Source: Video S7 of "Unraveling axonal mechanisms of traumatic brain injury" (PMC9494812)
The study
The authors grow human neurons, derived from H9 embryonic stem cell neural stem cells, in microfluidic chambers where only axons cross a flow channel. A syringe pump drives fluid across the axons, perpendicular to them, as a mechanical injury. They study the immediate response of axonal structure and function.

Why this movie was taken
It follows one cytoskeletal protein live in an axon subjected to injury. Neurons were transfected with CAMSAP2-GFP; CAMSAP2 binds microtubule minus ends and spectrin. Single panel, GFP channel only, inverted grayscale (darker means more CAMSAP2-GFP). Recorded at 1 frame per second, 420 frames, printed clock 0 to 419 s. Scale bar 10 µm. The general protocol is a low basal flow, then 100 µL/min for 90 s, a brief 10 s flow reversal, and return to basal flow; when the injury starts and ends in this movie is not stated.

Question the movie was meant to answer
Does the CAMSAP2-GFP signal along the axon change in shape, position or intensity over the recording, and if so, when, where and for how long?

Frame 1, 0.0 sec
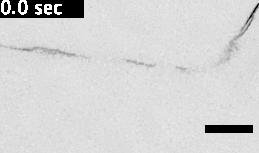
This is a living human axon that holds its shape and carries cargo on overlapping, mostly non-centrosomal microtubules, inside a membrane skeleton of actin and spectrin. Known work shows that CAMSAP2 binds free microtubule minus ends and stays on the lattice laid down as they grow, forming stable stretches that protect the ends from depolymerising and seed new microtubules. Because CAMSAP2 also binds spectrin, it could link the microtubules to the cortex. Fluid pushed across the axon should bend and stretch it, testing whether these stretches hold, shift, break or lose CAMSAP2.

At the start, the axon carries CAMSAP2-GFP in separate stretches: one nearly 20 µm long, then two of roughly 6 and 2–3 µm, with faint gaps between. The gaps do not mean the axon is broken; microtubule lattice without CAMSAP2 would be unlabelled, and an out-of-focus segment would also look faint. The long stretch splits into strands partway along, so it is probably several decorated microtubules side by side, perhaps exaggerated by overexpression. Beyond the short stretches, the process turns sharply and the signal becomes diffuse, then much stronger in parallel strands, probably a thicker microtubule bundle. One frame cannot show whether the flow has already deflected the axon.

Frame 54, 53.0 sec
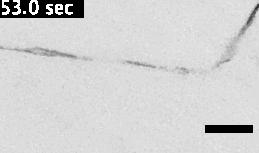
The axon keeps its CAMSAP2-decorated microtubules in place through the first 53 s, with no bending or breakage; its stretches creep sideways by only 0.1–0.3 µm, mostly after about 40 s. Microtubules carried by motors can move at around 1 µm/s, so these are probably held in place by crosslinks to neighbouring microtubules, and perhaps to the spectrin cortex. Label flickers, most deeply at about 20–24 s, when the middle and smallest stretches nearly vanish and then return. Other work shows that CAMSAP2 is stably deposited on the lattice [PMC7063570], so this fits a focus change rather than unbinding and rebinding.

The smallest stretch, beside the bend, is not a single line: at 45 and 53 s it resolves into two short filaments about 0.8 µm apart. Microtubules were therefore already separate there before the axon moved appreciably, perhaps around an organelle or a pre-existing widening. A short filament at the bend, first visible by 5–11 s, is clear by 53 s, and faint label in the gap between the short stretches supports a continuous axon. Either strong flow has not begun, or this axon is resisting it.

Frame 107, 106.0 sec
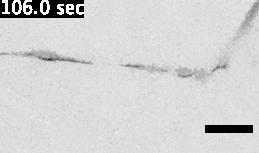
The axon is beginning to yield sideways without breaking. It first creeps at about 10–20 nm/s, so by 97 s the long stretch has shifted about 0.8 µm and the middle one about 0.3 µm; from about 104 s the pace rises roughly tenfold, bringing them to about 1.2 and 0.7 µm by 106 s. Their order and the gap between them persist, so the microtubules are probably carried with the axon rather than transported along it. The creep fits gradual drag or loosening adhesion, and the abrupt speeding-up fits stronger flow or a failing attachment, but nothing here reports the flow.

The smallest stretch keeps two filaments, clearly resolved at 65 and 83 s. At 71 and 78 s the outer one is sharp while the other is haze, so they probably lie at different heights. Their separation grows from about 0.8 to 1.0–1.2 µm, and from about 99 s a hazy patch joins them toward the bend; microtubules may be splaying further.

Label blurs everywhere at 74–75 s, and again around 88 and 104 s, returning within seconds. The long stretch's strands merge near 71 s but part again at 83 s. These are focus changes, not CAMSAP2 release.

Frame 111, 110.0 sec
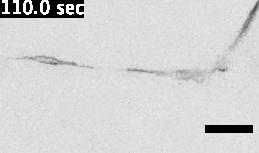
The axon now gives way quickly: its two main CAMSAP2-decorated stretches move 0.6–0.8 µm further in the same direction in 4 s, close to 0.2 µm/s, against less than 0.05 µm/s before about 104 s. The short filament at the bend moves no more than 0.2–0.3 µm, so the bend is probably better anchored, by adhesion or by the thicker process beyond it, while the free span bows under drag.

As the axon moves, the long stretch resolves into two strands that part and rejoin around an unlabelled space, so its microtubules stay separate while being carried along. The strands past the bend also sharpen by 109 s, and the middle stretch fades then recovers within a second, too fast for CAMSAP2 to unbind and rebind.

Beside the bend, the two filaments are still resolved at 108 s, a little over 1 µm apart, then blend with the neighbouring haze into one diffuse patch by 110 s. Further splaying or buckling could produce this, but so could tilt out of focus.

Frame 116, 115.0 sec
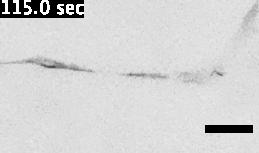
The axon is still being carried sideways in one piece, and its bend has now joined in. The two main CAMSAP2-decorated stretches move another 0.9 µm in 5 s, keeping the same pace of close to 0.2 µm/s, and the short filament at the bend moves nearly as far. My earlier idea that the bend is better anchored is therefore weakened; it may simply have yielded later.

That filament also slides toward the middle stretch and bends into a small hook, visible from about 111 s and still present at 115 s. This is probably a microtubule, or a few, buckling as local tension drops or the end is pushed inward, although two crossing filaments could look alike. Next to it, the two short filaments resolve again at 112–113 s, now about 1.2 µm apart, so this part of the bundle is probably spreading as the axon bows.

The paired strands of the long stretch remain distinguishable through 113 s. By 115 s one stays sharp while its partner blurs, so the bundle is probably tilting or twisting rather than losing CAMSAP2. The strands past the bend fade, recover and fade again within seconds, which also favours movement out of focus.

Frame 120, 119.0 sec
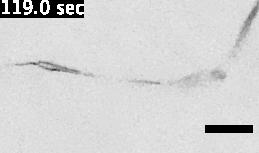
The axon is now bowing rather than moving as one piece: its middle CAMSAP2-decorated stretch moves sideways by about 1.3 µm in two jumps (116–117 and 118–119 s), against 0.4–0.5 µm at the near end of the long stretch and under 0.5 µm at the bend. The diffuse patch between the middle stretch and the bend now slopes, completing the curve. This partly restores the idea that the bend is better anchored; it may slip briefly, then hold while drag pulls on the freer span.

The blurred partner strand of the long stretch returns by 118–119 s, outlining a lens-shaped opening, so its microtubules kept their CAMSAP2 and remain separate. The strands past the bend also sharpen from 116 s. The visible middle stretch, however, shortens from about 8–9 to 6 µm, probably because its ends tilt out of focus.

The hook gives way to a small tangled cluster, then a compact patch. Further buckling or looping of microtubules under local compression could explain this, but blurred, overlapping filaments could too.

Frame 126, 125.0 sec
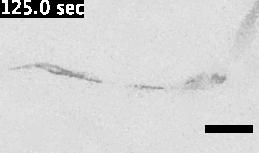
The axon is still being carried sideways, and its middle leads: the middle CAMSAP2-decorated stretch moves about 1.1 µm in 6 s, back to nearly 0.2 µm/s after its burst, while the bend moves about 0.8 µm and the near end about 0.6 µm. The bow therefore deepens toward the bend. The bend again yields late, fastest after 123 s, fitting a partly held attachment that slips or deforms rather than a firm anchor.

The thin near end of the long stretch drops mainly by 121 s, while the point where its strands part moves less, sharpening a shallow arch there. Uneven drag or a stiffer local bundle could cause this. The middle stretch stays at the same place along the axon, so its microtubules are still carried with the shaft rather than dragged lengthwise. The long stretch looks about 1–2 µm longer, but its end may simply have come into focus.

Its opening narrows and blurs from 121 s, though strands remain distinguishable at 125 s. Beside the bend, label stays clustered and one short filament resolves repeatedly between 121 and 125 s, supporting overlapping microtubules. The strands beyond fade, probably moving out of focus, without proof of CAMSAP2 loss.

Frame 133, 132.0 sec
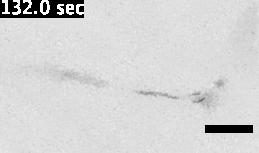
The axon's greatest sideways yielding has moved toward the bend: the patch beside it swings about 3 µm, mostly between 127 and 130 s, against 1–2 µm for the middle stretch and about 1 µm for the small cluster at the bend. The patch and cluster now form a sharp corner, so drag is probably concentrating curvature beside a partly held point.

Within the patch, two short CAMSAP2-decorated filaments resolve about 1.5 µm apart in an oval haze from 129–130 s. Two filaments were already there, about 0.8 µm apart, before the axon moved fast, so the new event is that they have been spread further. This fits microtubules splaying in a widened or folded axon; in other cultured neurons, fluid pressure produces swellings within about 5 s, many with few microtubules left [PMC8785443]. Without a membrane label a swelling here remains unproven, and rotation of the pair could add to the spread. The cluster briefly resolves as a ring of about 1 µm at 128 s, perhaps a looped microtubule, then blurs.

The long stretch abruptly becomes a broad, faint band from 129 s while the middle stretch stays sharp and lengthens toward the bend. The axon is therefore probably tilting out of the focal plane, although local CAMSAP2 loss cannot be excluded until focus returns.

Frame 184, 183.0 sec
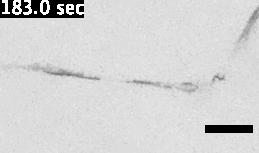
The axon has stopped yielding and its middle is slowly recoiling: the middle CAMSAP2-decorated stretch peaks about 6 µm from its start, holds until about 143 s, then returns roughly 2 µm by 183 s, with about 1.5 µm at the bend. The long stretch returns only 0.2–0.3 µm, so the recoil starts where the axon was most bowed. The stretches also slide about 1 µm or more back along the axon, as expected if the bowed span is shortening. Easing drag probably lets stored elastic tension pull it back. The turn comes only about 40 s after fast yielding began, less than the protocol's 90 s of strong flow, so flow may have started well before the fast phase; the movie does not show it. A gradual return lasting at least 40 s suits viscoelastic relaxation better than a 10 s flow reversal alone.

The long stretch recovers its dark strands by 140 s, so its fading was mainly defocus, not CAMSAP2 loss; it fades and returns again around 143 and 179 s.

Not everything straightens. The patch persists as an oval about 4 by 2 µm, its two filaments still about 1.4 µm apart around an unlabelled centre, consistent with splaying within a swelling. The cluster at the bend resolves into a zigzag filament from 138 s that lasts at least 40 s, supporting a buckled microtubule bundle still under compression or permanently bent.

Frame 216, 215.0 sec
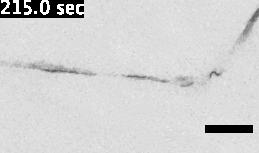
The axon continues its slow recoil, probably viscoelastic relaxation, but the distortion beside the bend barely relaxes with it. The middle CAMSAP2-decorated stretch returns about 1 µm further sideways at a slowly falling rate, the bend 0.8–1.0 µm and the long stretch about 0.5 µm, and the stretches slide 0.6–1 µm back along the axon. Stored tension is probably running down against viscous drag and adhesion.

The oval's two decorated filaments stay about 1.4 µm apart, close to their widest, and the bend filament keeps its wavy shape, now over 70 s after it was first resolved. The extra spreading and the buckle therefore outlast much of the recoil, perhaps because crosslinks have slipped or the recoil itself keeps the microtubules compressed.

At 194 s, the oval and bend filament fade strongly while the strands beyond sharpen and the long stretch opens into two strands. They return by 199 s, so this is a focus change rather than CAMSAP2 loss. The long stretch's microtubules remain separate and labelled.

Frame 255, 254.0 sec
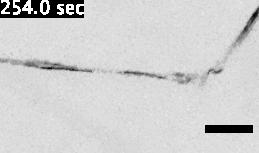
The axon's recoil is running down: its long and middle CAMSAP2-decorated stretches, the oval and the bend each return about 0.5–0.8 µm sideways over 39 s, roughly half the middle stretch's previous rate. The span now moves almost as one piece, and the stretches slide up to 0.6 µm back along the axon. This slowing fits stored tension nearing balance with adhesion and internal drag.

The distortion beside the bend persists. The oval's two filaments remain about 1.3 µm apart around a paler centre, only slightly closer than before. The wavy filament persists too, but its arch flattens and its ends spread by perhaps 0.5 µm, so the buckle may be partly easing, although rotation could look similar. Diffuse label now links toward it from the oval side, suggesting folded but continuous microtubules.

Label fades in different parts at 234 s and blurs everywhere at 241 s, then recovers by 245 s, which fits focus drift. Between 253 and 254 s something different happens: every region, including the strands past the bend, becomes 1.5–1.8 times stronger within one second, in unchanged shape. CAMSAP2 could hardly bind everywhere at once, and a focus shift would be expected to affect regions at different heights differently, so this is most likely a change in imaging brightness and says nothing about CAMSAP2 amount.

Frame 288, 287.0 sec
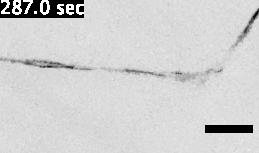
The axon has nearly finished recoiling: its long and middle CAMSAP2-decorated stretches return only about 0.3–0.4 µm sideways in 33 s, roughly half the previous distance, and the bend hardly moves. The sliding back along the axon has also nearly stopped. Remaining tension is probably close to balance with adhesion and internal drag, leaving the axon settled rather than actively recovering.

The long stretch again resolves into strands that part and rejoin around an unlabelled space, so its microtubules have remained separate and labelled.

Beside the bend, the two filaments in the oval, about 1.25 µm apart, are clear at 260 s, blur by 270 s and return at 276 and 284 s. The strands past the bend do the reverse, sharpest at 270 and 282 s, so these regions probably lie at different heights. The wavy filament is continuous and dark through 284–286 s. By 287 s the oval is partly haze and the wavy filament is fainter, but it keeps its outline, so a sudden loss of focus is likelier than CAMSAP2 loss or microtubule breakage.

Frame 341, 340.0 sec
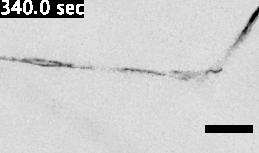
The axon has settled: its bend holds still, while the long and middle CAMSAP2-decorated stretches creep back only about 0.2–0.3 µm sideways in 53 s, and the middle stretch slides at most 0.5 µm along the axon. Most recoverable elastic tension has probably been spent.

The distortion beside the bend remains. The wavy filament, faint at 287 s, is dark again at 288 s and still wavy at 340 s, so it had only lost focus. Its shape varies with focus, leaving the earlier suggestion of easing unsupported.

The oval's two filaments sharpen alternately: one at 305 and 322 s, as the long stretch and the strands past the bend blur, the other at 314 s as those strands sharpen. They therefore probably lie at different heights, as they seemed to before the axon moved fast, so depth alone is not a sign of injury. Their spacing is: at about 1.2 µm it has narrowed a little from its peak of about 1.5 µm but still exceeds the original 0.8 µm. Both keep CAMSAP2, so their minus-end-stabilised lattice probably survives, displaced but not dismantled.

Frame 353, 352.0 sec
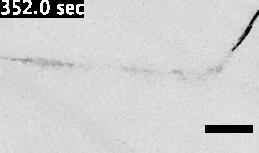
The axon stays settled: its bend and its CAMSAP2-decorated stretches move no more than the frame-to-frame flicker over these 12 s, so neither recoil nor repair is measurable. The wavy filament and the oval's separated filaments persist through 350 s.

By 352 s the long and middle stretches, the oval and the bend filament all fade, after slight weakening at 350 s, while the strands past the bend become sharp and dense. Such opposite changes within about 2 s fit a focus shift and support the view that the regions lie at different heights; CAMSAP2 release would not be expected to sharpen the other strands.

In focus, the strands past the bend end abruptly 4–5 µm from the wavy filament, with only faint label between. This is probably where dense CAMSAP2 decoration stops, leaving sparsely decorated or out-of-focus microtubules to bridge the bend. A break there seems unlikely, but it cannot be excluded without a microtubule or membrane marker.

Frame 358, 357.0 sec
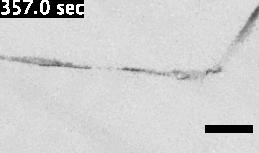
The axon remains settled, and its distorted microtubules keep their CAMSAP2: the long and middle stretches, the oval and the wavy bend filament stay faint until 354 s, then recover by 356–357 s in the same places. Such a rapid, widespread return, with the strands past the bend blurring at the same time, confirms that the fading at 352 s was a focus shift rather than release and rebinding.

The order of return supports three-dimensional splaying. In the oval, one filament is sharp at 355 s while its partner is haze; by 357 s the partner resolves as a small hooked or looped filament, probably a curled microtubule or a few crossing ones. The long stretch parts into strands around an opening at 356 s, then one blurs while the other stays sharp.

Thin label spans the gap between the wavy filament and the dense strands at 353–356 s, making a break at the bend less likely, although only a membrane or microtubule marker could prove continuity.

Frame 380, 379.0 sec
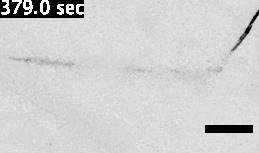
The axon remains settled, and its distorted microtubules show neither straightening nor further displacement over these 22 s. The long and middle stretches, oval and bend hold position to within flicker, and the oval's separated filaments and the wavy filament persist through 372 s.

The axon's three-dimensional layout becomes clearer after that. At 375 s, the long stretch parts cleanly around its opening and one oval filament sharpens while its hooked partner fades, just as the strands past the bend darken. By 379 s, only those strands are crisp, and everything before the bend is faint. This repeats the 352 s pattern, so a focus shift is much likelier than CAMSAP2 loss; the oval's two filaments probably occupy different heights.

The wavy filament looks straighter at 375 s, with its end turned up toward the dense strands and faint label tapering between them. This further supports sparsely decorated, continuous microtubules rounding the bend. The straightening coincides with refocusing, so it is not evidence that the buckle has relaxed.

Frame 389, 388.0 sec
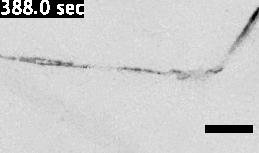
The axon remains settled and its distorted microtubules keep their CAMSAP2. The long and middle stretches, the oval's filaments and the wavy bend filament all return by 380 s, one second after nearly vanishing, and in the same places to within flicker. That is far too fast and widespread for CAMSAP2 to unbind and rebind, so the fading at 379 s was a focus shift. The strands past the bend blur as the rest returns, then partly sharpen again by 388 s.

In the oval, the filament on the outer side of the bend is the sharper one at 382–384 s, and its partner catches up from 385 s, again fitting microtubules at different heights. By 388 s the two seem joined by a short slope, so they could instead be one folded or looped bundle.

The wavy filament shows a stepped arch at 384 s but a straighter, upturned form at 388 s, so its apparent shape still follows focus. Neither unbuckling nor repair is detectable more than four minutes after the distortion became clear.

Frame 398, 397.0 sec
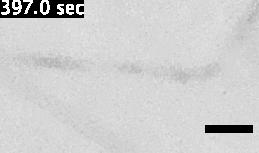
The axon stays settled until its signal blurs, and its distorted microtubules are still unrepaired when last seen clearly. Through 392 s the long stretch parts around its opening, the oval keeps its separated filaments, and the wavy filament shows its stepped arch again, with thin label linking it to the oval. That link further supports microtubules continuing through the damaged region.

From 393 s, CAMSAP2-GFP softens into broad haze along the whole axon, without a sideways shift or break. The strands past the bend fade first, while the oval's outer filament is still crisp at 394 s. This reverses the 379 s order, fitting a focus shift in the opposite direction and regions at different heights. Another out-of-focus process becomes slightly clearer as the axon blurs, which also argues against CAMSAP2 release or bleaching. Unlike earlier episodes, the strands past the bend do not sharpen in exchange, so the focal plane has probably left the whole axon. Until focus returns, local CAMSAP2 loss cannot be excluded.

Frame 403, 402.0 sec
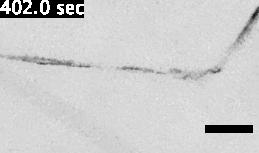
The axon has kept its CAMSAP2-decorated microtubules through the blur, so the local loss left open at 397 s is now unlikely. Every stretch comes back by 402 s in its earlier place to within flicker, and the long stretch again parts around its opening. This gradual, axon-wide return over about 4 s fits the focal plane moving back, not CAMSAP2 rebinding.

The order of return mirrors the loss: the oval's outer filament leads from 398 s, its partner is clear by 401–402 s as the outer one softens, and the dense strands past the bend sharpen last. The oval's microtubules are therefore probably still splayed at different heights, and the wavy filament is unrepaired.

At 402 s, label runs almost unbroken from the oval through the wavy filament and, thinly, into the dense strands. This is the clearest support yet for microtubules continuing around the bend, though overlapping separate ones could look the same.

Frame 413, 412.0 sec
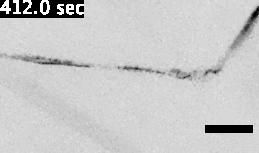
The axon remains settled, and its damaged region is still distorted but well decorated. The long and middle stretches, the oval and the bend hold position to within flicker. At 404 s the oval and middle stretch fade as the strands past the bend sharpen, and they recover from 405 s, the same focus-linked exchange as before. By 412 s nearly the whole axon is dark at once, but all regions brighten together by roughly a fifth at about 411 s, so darkness alone does not measure CAMSAP2. The relative strength is more telling: each stretch still carries a share of the axon's label similar to or larger than its share at the start, apart from modest shifts, so no stretch has selectively lost its CAMSAP2.

In the oval, the outer filament sharpens from 409 s, and by 412 s a short slope again seems to join it to its partner, as at 388 s. That recurrence makes one folded or looped bundle somewhat more plausible, though two crossing microtubules could look the same. The wavy filament keeps its stepped arch from 407 s, so the buckle has not relaxed.

The near-unbroken label from oval to wavy filament at 402 s did not last; only speckled haze spans it at 412 s, so I gave that evidence for continuity too much weight. Thin label does still link the wavy filament to the dense strands.

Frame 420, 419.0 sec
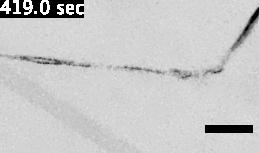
The axon ends the recording settled, with its damaged region still distorted and its microtubules still carrying CAMSAP2. The long and middle stretches, the oval and the bend hold position to within flicker, and the long stretch parts cleanly around its opening from 416 s.

The oval's outer filament is crisp at 414 s while the strands past the bend blur; by 417–418 s those strands are dense, the inner filament is the sharper, and the outer one is haze. Both are clear at 419 s. This again fits filaments at different heights, and the sloping link between them fades in and out, so a single folded bundle is no better supported. In the few recent frames that resolve both, they are about 1.1 µm apart, nearer their original 0.8 µm than their 1.5 µm peak, so part of the spreading has closed. The wavy filament flattens at 417–418 s and partly regains its arch, following focus rather than relaxing.

The middle stretch yielded about 6 µm and has recovered about four-fifths of it; the long stretch yielded over 4 µm and has recovered only about half, and both still creep back by a few nanometres per second. The axon therefore probably responded partly elastically, with lasting local rearrangement beside the bend but no visible break or selective CAMSAP2 loss.

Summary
Dynamic microtubules, stable CAMSAP2-decorated stretches and a spectrin-actin cortex together let an axon bend without losing its tracks. Here the axon carries CAMSAP2 in separate stretches and is nearly still at first, creeps sideways from about 40 s, then yields fast (about 0.2 µm/s) from about 104 to 132 s, probably under drag, though flow timing is not shown. The middle stretch peaks about 6 µm from its start. Beside the sharp bend, perhaps a partly held point, two filaments already lay about 0.8 µm apart before this; they spread to about 1.5 µm in an oval, and the filament at the bend becomes hooked, then zigzag by 138 s, probably splayed and buckled microtubules. From about 143 s the middle recoils ever more slowly, and the axon has largely settled by about 290–340 s as stored tension runs down. The middle stretch ends 1.2 µm from its start, the long stretch 2 µm, and the oval and wavy filament remain at 419 s. No break is visible.

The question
Partly answered. Position changes clearly: all stretches before the bend shift sideways, slowly from about 40 s and fast at 104–132 s, then return by about 80% (middle stretch) or 50% (long stretch), still creeping at the end (compare 0, 134, 254 and 419 s). Shape changes beside the bend: the paired filaments widen from 0.8 to 1.5 µm and narrow to about 1.1 µm, while the bend filament, straight at 53 s, buckles from about 111 s and stays wavy. Intensity is answered poorly. Label fades at about 20–24, 75, 241, 352, 379 and 393–397 s but returns within seconds, often as other regions sharpen, so focus explains it. Label then jumps 1.5–1.8-fold everywhere within one second at 254 s, most likely an imaging change, so amounts before and after cannot be compared. Each stretch's share of the label stays broadly similar, excluding wholesale or strongly selective loss. Two other axons of this study, without CAMSAP2 label, also swing within 20–50 s and return slowly and partly, by larger distances. Without flow timing or an uninjured control, injury as the cause remains probable.

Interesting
1. The axon recoils unevenly: the middle stretch's remaining displacement halves about every 45 s after 143 s, while the long stretch barely returns before 183 s and recovers at half that speed or less. This could be viscoelastic relaxation with uneven adhesion, spectrin or microtubule crosslinks setting local rates. Confidence: high for the difference, moderate for the cause. Test: record flow alongside position, and compare axons after spectrin depletion or taxol.

2. Distortion concentrates beside the bend, where microtubules were already separate, and outlasts much of the recoil. A pre-existing widening or curved, adherent site could be a weak point where drag splays and buckles microtubules; in other neurons fluid pressure produces swellings within about 5 s that recover slowly [PMC8785443]. Confidence: high for persistence and for the earlier separation, low for cause. Test: image membrane and tubulin in three dimensions in straight and bent axons before and after flow, then watch for stalled cargo.

3. The long stretch repeatedly parts around the same unlabelled space, before and after recoil. An organelle such as a mitochondrion could hold its microtubules apart, or they may simply be loosely crosslinked. Confidence: moderate for separate bundles, low for an organelle. Test: label mitochondria and tubulin, follow by electron microscopy, and repeat with endogenously tagged CAMSAP2 to exclude overexpression bundling.

